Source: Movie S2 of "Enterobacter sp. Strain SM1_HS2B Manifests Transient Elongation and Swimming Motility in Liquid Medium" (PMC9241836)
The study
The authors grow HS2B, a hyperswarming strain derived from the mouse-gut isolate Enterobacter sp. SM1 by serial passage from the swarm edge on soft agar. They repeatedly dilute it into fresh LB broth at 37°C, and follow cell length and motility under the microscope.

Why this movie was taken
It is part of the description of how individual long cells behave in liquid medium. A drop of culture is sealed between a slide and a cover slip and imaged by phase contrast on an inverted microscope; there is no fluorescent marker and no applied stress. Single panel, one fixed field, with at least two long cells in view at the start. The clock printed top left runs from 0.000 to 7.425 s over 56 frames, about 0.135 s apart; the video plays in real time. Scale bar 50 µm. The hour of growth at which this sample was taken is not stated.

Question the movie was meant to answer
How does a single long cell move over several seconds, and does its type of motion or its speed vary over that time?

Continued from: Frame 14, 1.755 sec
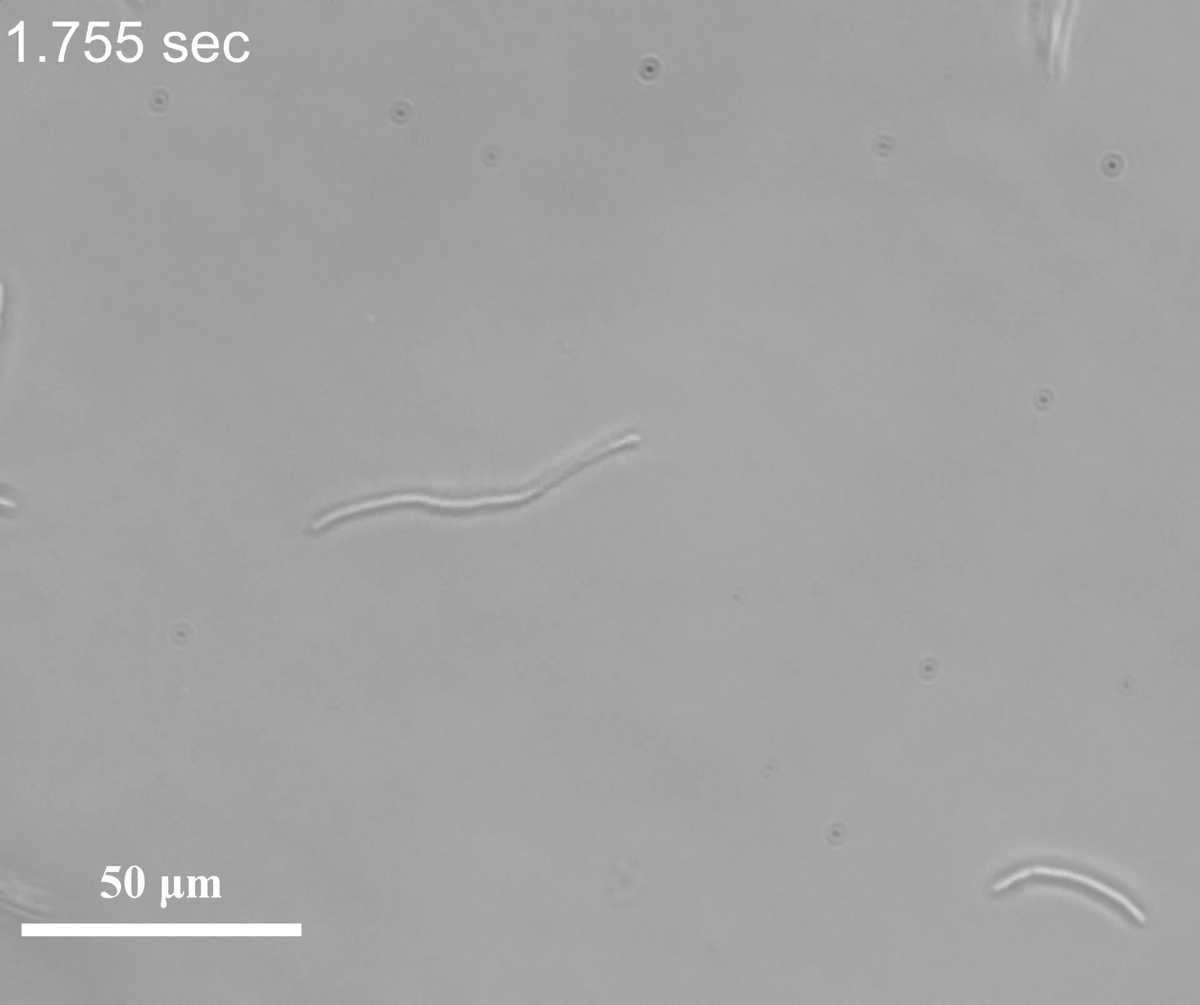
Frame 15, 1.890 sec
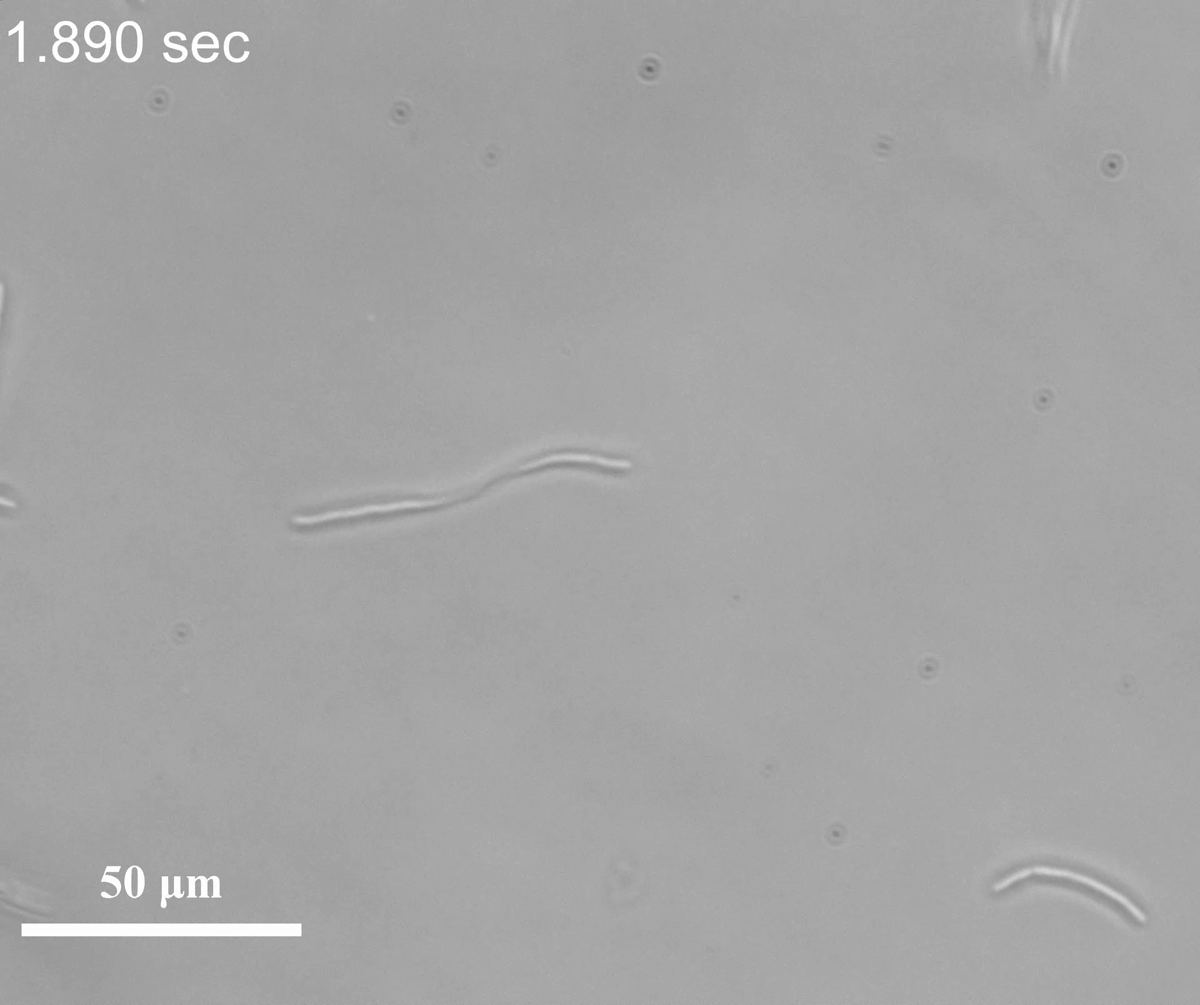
The filament keeps swimming the same way while it rolls, so the unbalanced thrust has now lasted about half a second. Along the cell axis the leading end advances about 3.7 µm and the trailing end about 2.7 µm in 0.135 s, averaging 20-25 µm/s. The roughly 1 µm gain in end-to-end distance is small and probably reflects a straighter projection rather than stretching.

The defocused stretch moves a further 13 µm or so toward the leading end relative to the body. The leading half straightens behind the tip, while the trailing portion returns to focus as a new arch. Another coupled shift in depth and bend supports rolling of a three-dimensionally curved body, although sampling could still disguise its direction.

The ends swing to opposite sides, the trailing one by about 4 µm, tilting the end-to-end line by roughly 6°. This could be wobble from an off-axis bend or the start of a turn; one interval cannot tell. The neighbouring filament remains still.

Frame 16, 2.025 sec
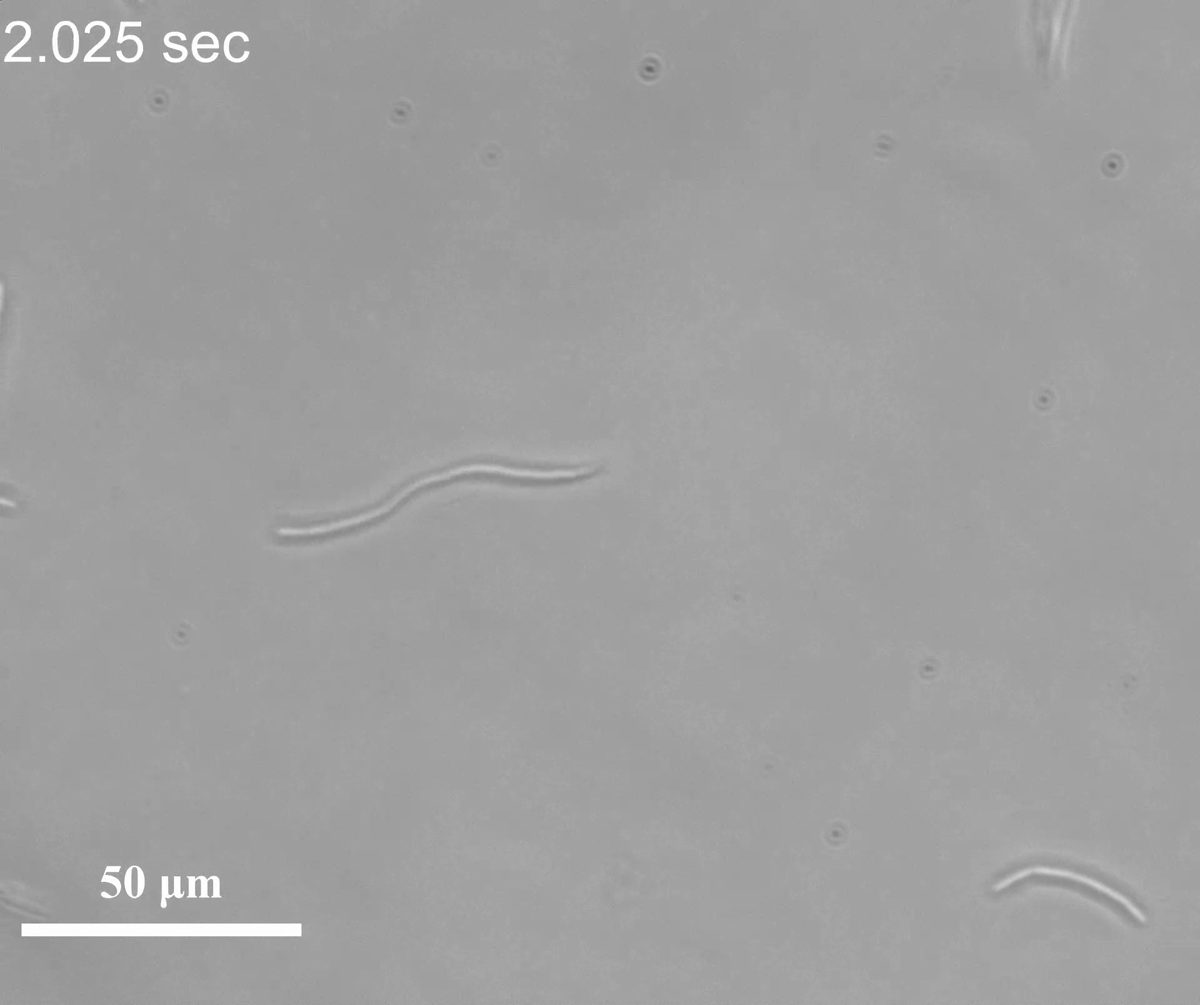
The filament keeps swimming in the same direction, so its thrust has stayed unbalanced for about 0.65 s. Along the cell axis the trailing end advances about 4.8 µm and the leading end about 2.8 µm, averaging 25-30 µm/s. The end-to-end distance falls by roughly 2 µm, undoing the previous gain. The cell cannot be stretching and shrinking this fast, so the difference probably reflects bends changing in projection. The body centre may have sped up slightly, but uncertainty in the tip positions leaves this open.

The main crest moves another 12 µm or so toward the leading end relative to the body, and a new bend forms near that end. The mid-body returns to focus while the extreme trailing tip fades, as a longer stretch did at 1.620 s. This fits the roll entering another cycle, but flexing could contribute. The earlier tilt has not reversed and grows by only 1-2°, so wobble and slow turning remain unresolved. The neighbouring filament stays still.

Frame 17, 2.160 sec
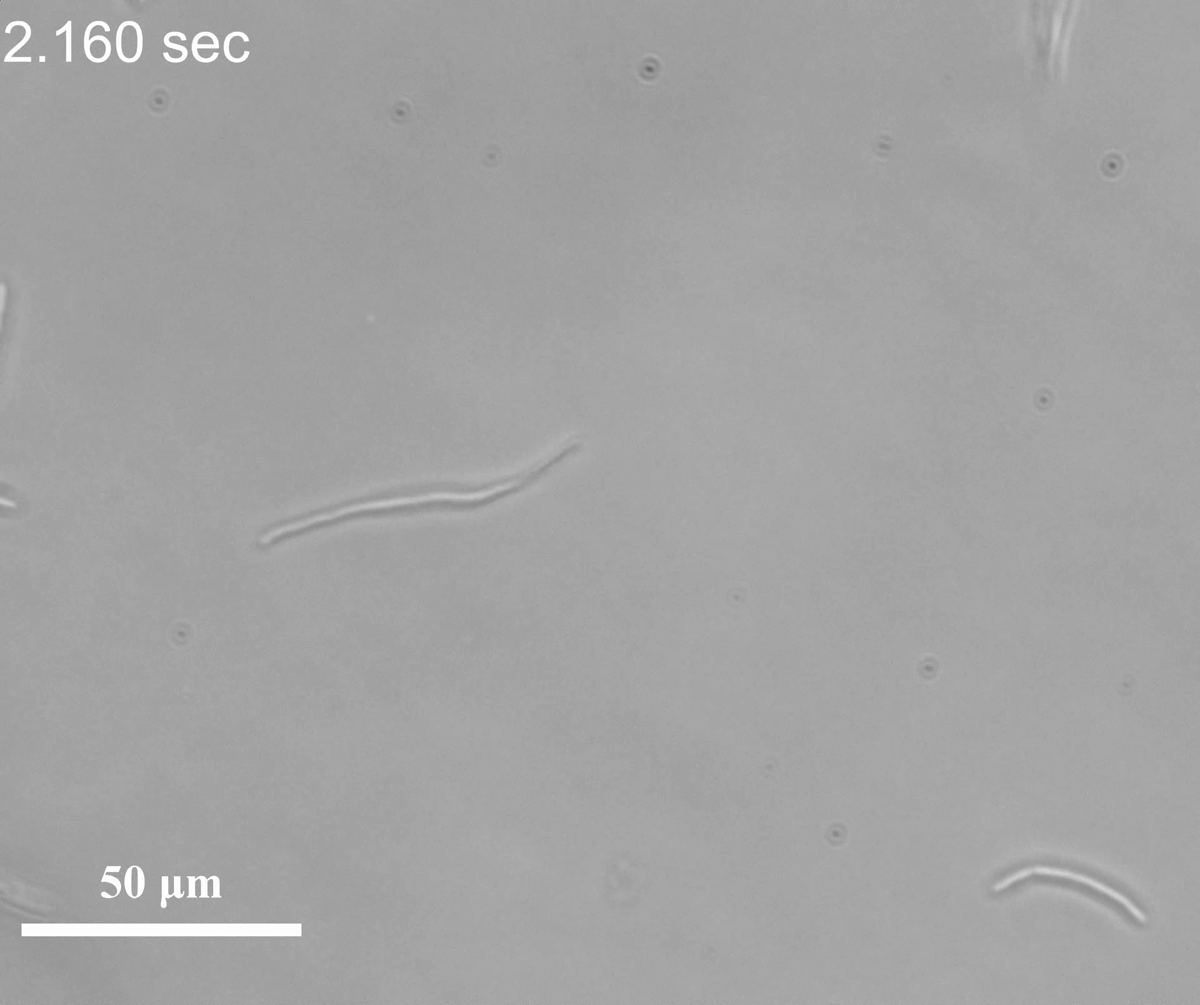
The filament keeps swimming the same way at a similar pace. Both ends advance about 3 µm along the cell axis in 0.135 s, just over 20 µm/s, with their separation unchanged, so the possible acceleration in the last interval has not continued. Unbalanced thrust has now lasted about 0.8 s.

The roll has probably completed slightly more than one cycle since 1.620 s. The trailing end again kinks aside and leaves focus while the leading half straightens, but the kinked stretch is now 12-14 µm long against 10-12 µm then, so the wave has run a little further in these 0.54 s. A full turn would then take less than 0.54 s, against 0.68 s before the pause. The body probably turns faster while swimming, though one repeat at this frame spacing is thin evidence. The trough behind the main crest moves about 12 µm forward relative to the body, continuing the wave.

The end-to-end line tilts another 6°, mostly because the trailing tip swings about 5 µm sideways. The rest of the body barely reorients, which favours wobble of a bent cell over steering in this interval. The neighbouring filament stays still.

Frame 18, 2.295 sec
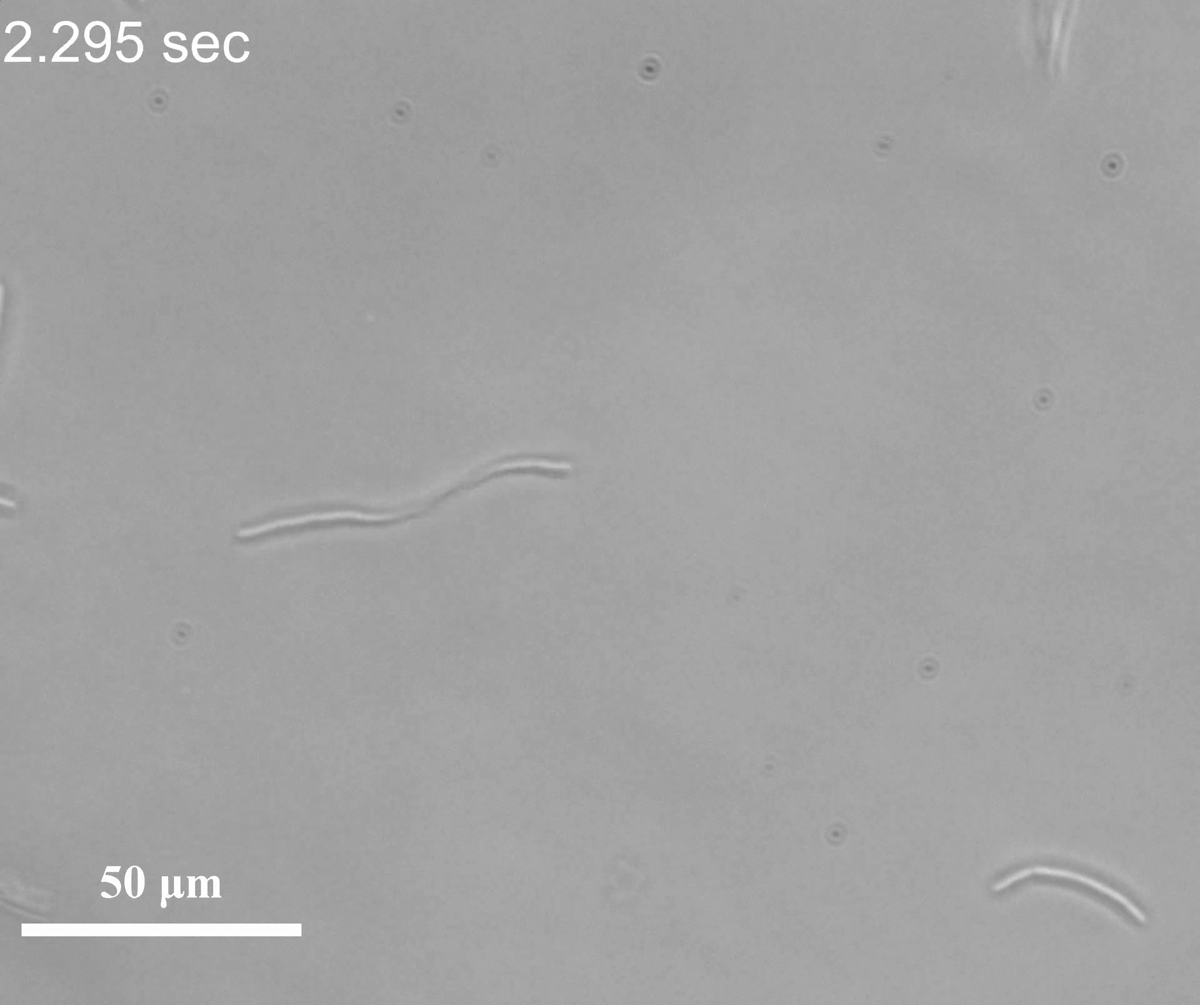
The filament keeps swimming in the same direction as its roll enters another cycle. The leading end advances about 4 µm and the trailing end about 3 µm along the cell axis in 0.135 s, averaging roughly 25 µm/s, so net thrust has persisted for over 0.9 s at a broadly steady pace.

The defocused stretch moves about 16 µm forward relative to the body, and the trailing tip returns to focus as a new arch. At 1.755 s, 0.54 s earlier, only the extreme tip had regained bright contrast; now a longer trailing arch has, and the present shape lies between those at 1.755 and 1.890 s. The roll has again gained more than a full cycle in 0.54 s, which puts one turn nearer 0.47 s, about 2 turns per second, with roughly 10-11 µm of advance per turn. The same sequence of bend and focus returning strengthens the case for a persistent, three-dimensionally curved body. Faster rotation disguised by the frame spacing remains possible.

The ends swing to opposite sides, and the end-to-end line tilts back by 5-6°, undoing most of the last change. This supports wobble from an off-axis bend, although the earlier tilt remains and could include a slow turn. The neighbouring filament stays still.

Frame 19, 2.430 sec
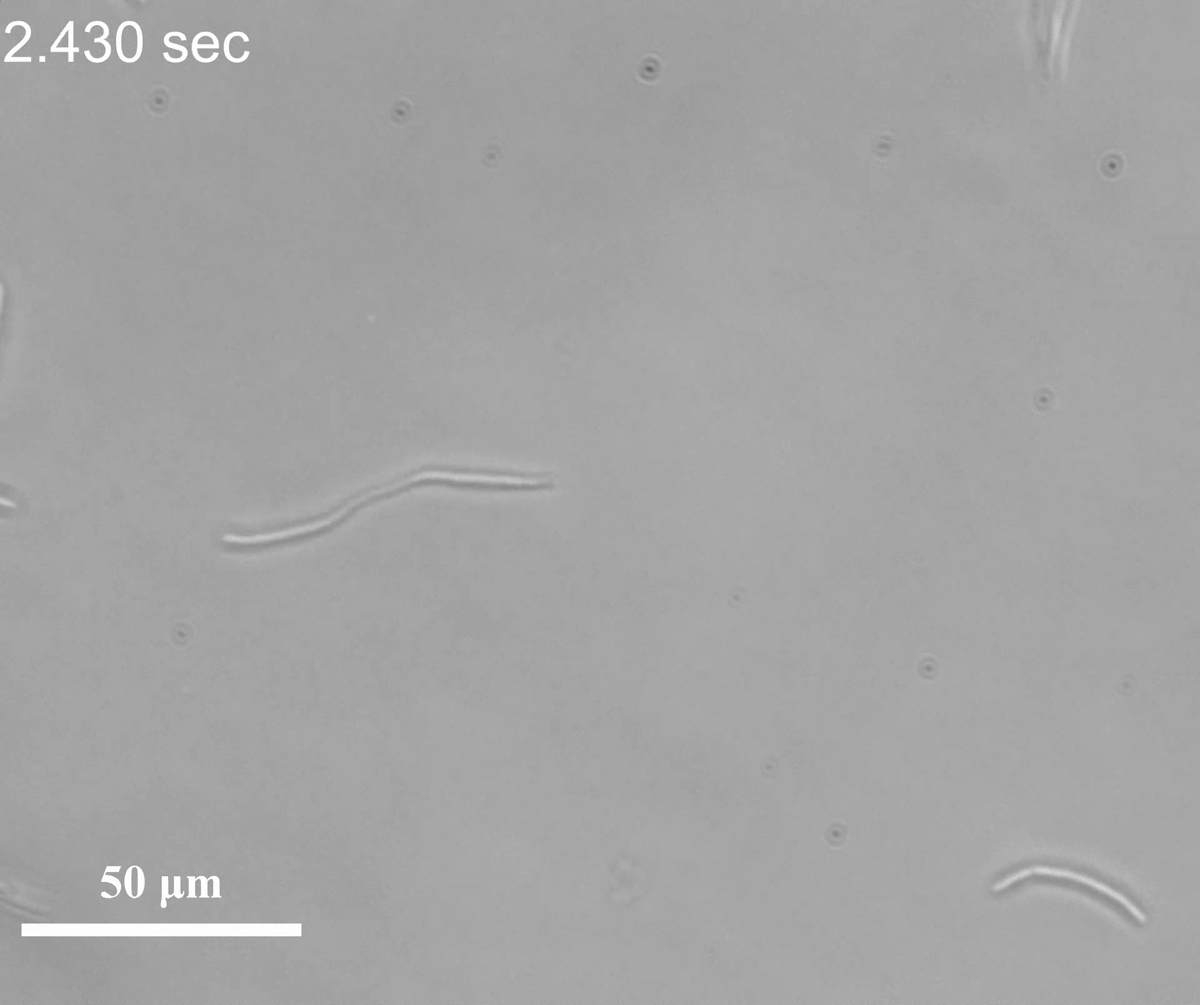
The filament keeps swimming in the same direction, so net thrust has now held for over 1 s. Along the cell axis the trailing end advances about 4 µm and the leading end just over 2 µm in 0.135 s, averaging roughly 23 µm/s. The end-to-end distance falls by about 1.6 µm. The ends have swapped which one gains more since the last interval, which fits bends changing in projection as the body rolls, not a real change in length or speed.

The main crest moves about 14 µm toward the leading end relative to the body, and the defocused stretch follows it. The trailing portion straightens behind the crest, and its extreme tip begins to fade. A similar fading was noted at 2.025 s, about 0.4 s ago, but the tip is less faded and less kinked now, so this is slightly short of a full turn. That fits a roll of about 0.47 s per turn.

The end-to-end line turns back by only 1-2°, so the filament holds a nearly constant heading. The neighbouring filament stays still.

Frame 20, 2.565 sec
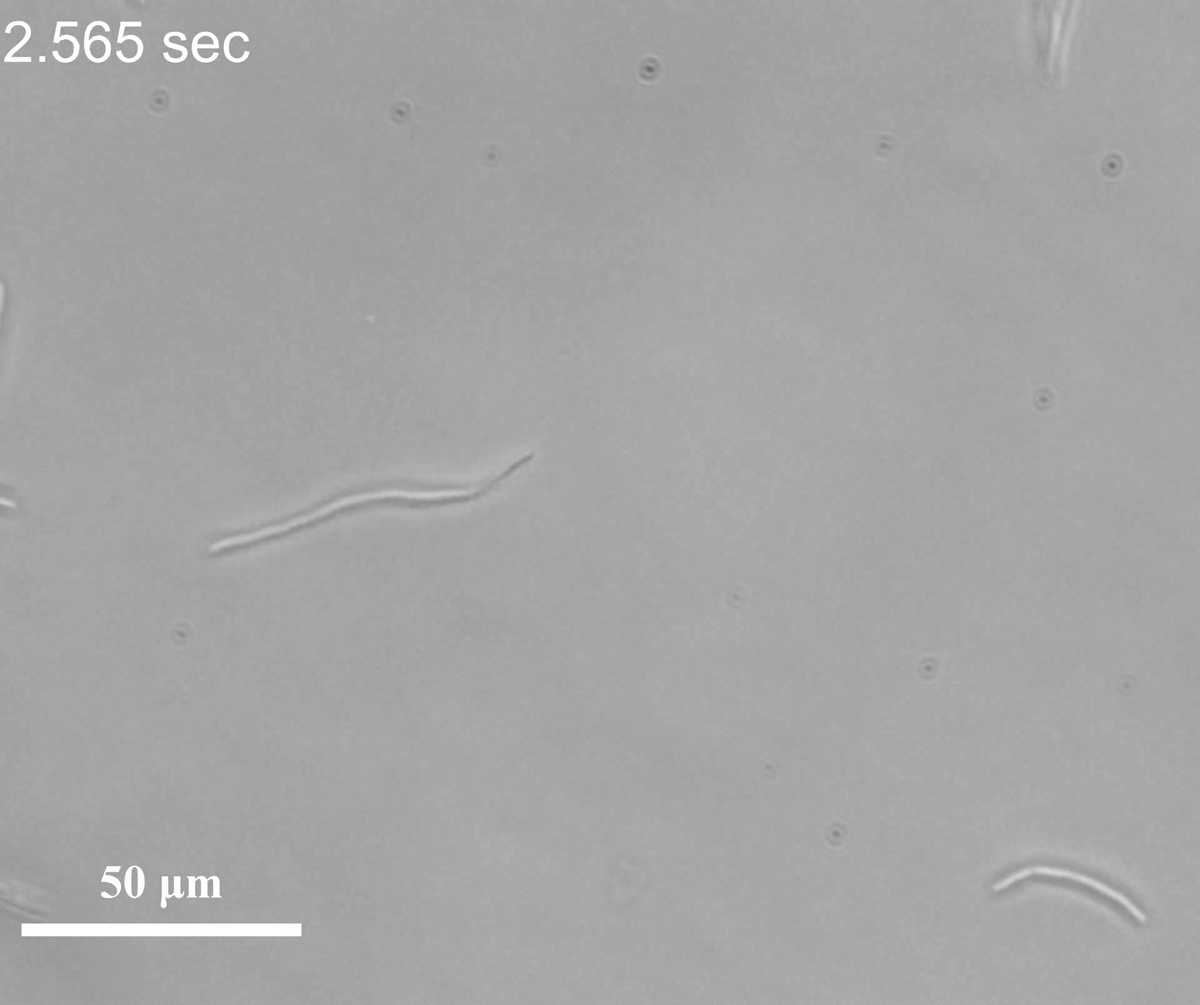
The filament keeps swimming the same way and completes another apparent roll. Both ends advance about 3 µm along the cell axis in 0.135 s, averaging just over 20 µm/s, with their separation unchanged. Net thrust has therefore held for about 1.2 s with no sustained speed change.

The trailing 11-12 µm again kinks aside and loses its bright contrast while the leading half straightens and returns to focus. This matches the 1.620 s phase closely, and the similar shape at 2.160 s lay between them, slightly further on in its turn. Two turns in 0.945 s give about 0.47 s each, or 2.1 turns per second, with 10-11 µm of advance per turn. The roll is thus faster than the 1.5 turns per second seen before the cell began to travel, as if more flagellar torque were acting or drag had fallen. Still faster rotation hidden between frames is also possible.

The end-to-end line tilts about 7°, mostly because the trailing tip swings nearly 6 µm sideways, returning it close to its angle at 2.160 s. Matching headings at matching phases favour wobble over steering during this cycle. The neighbouring filament stays still.

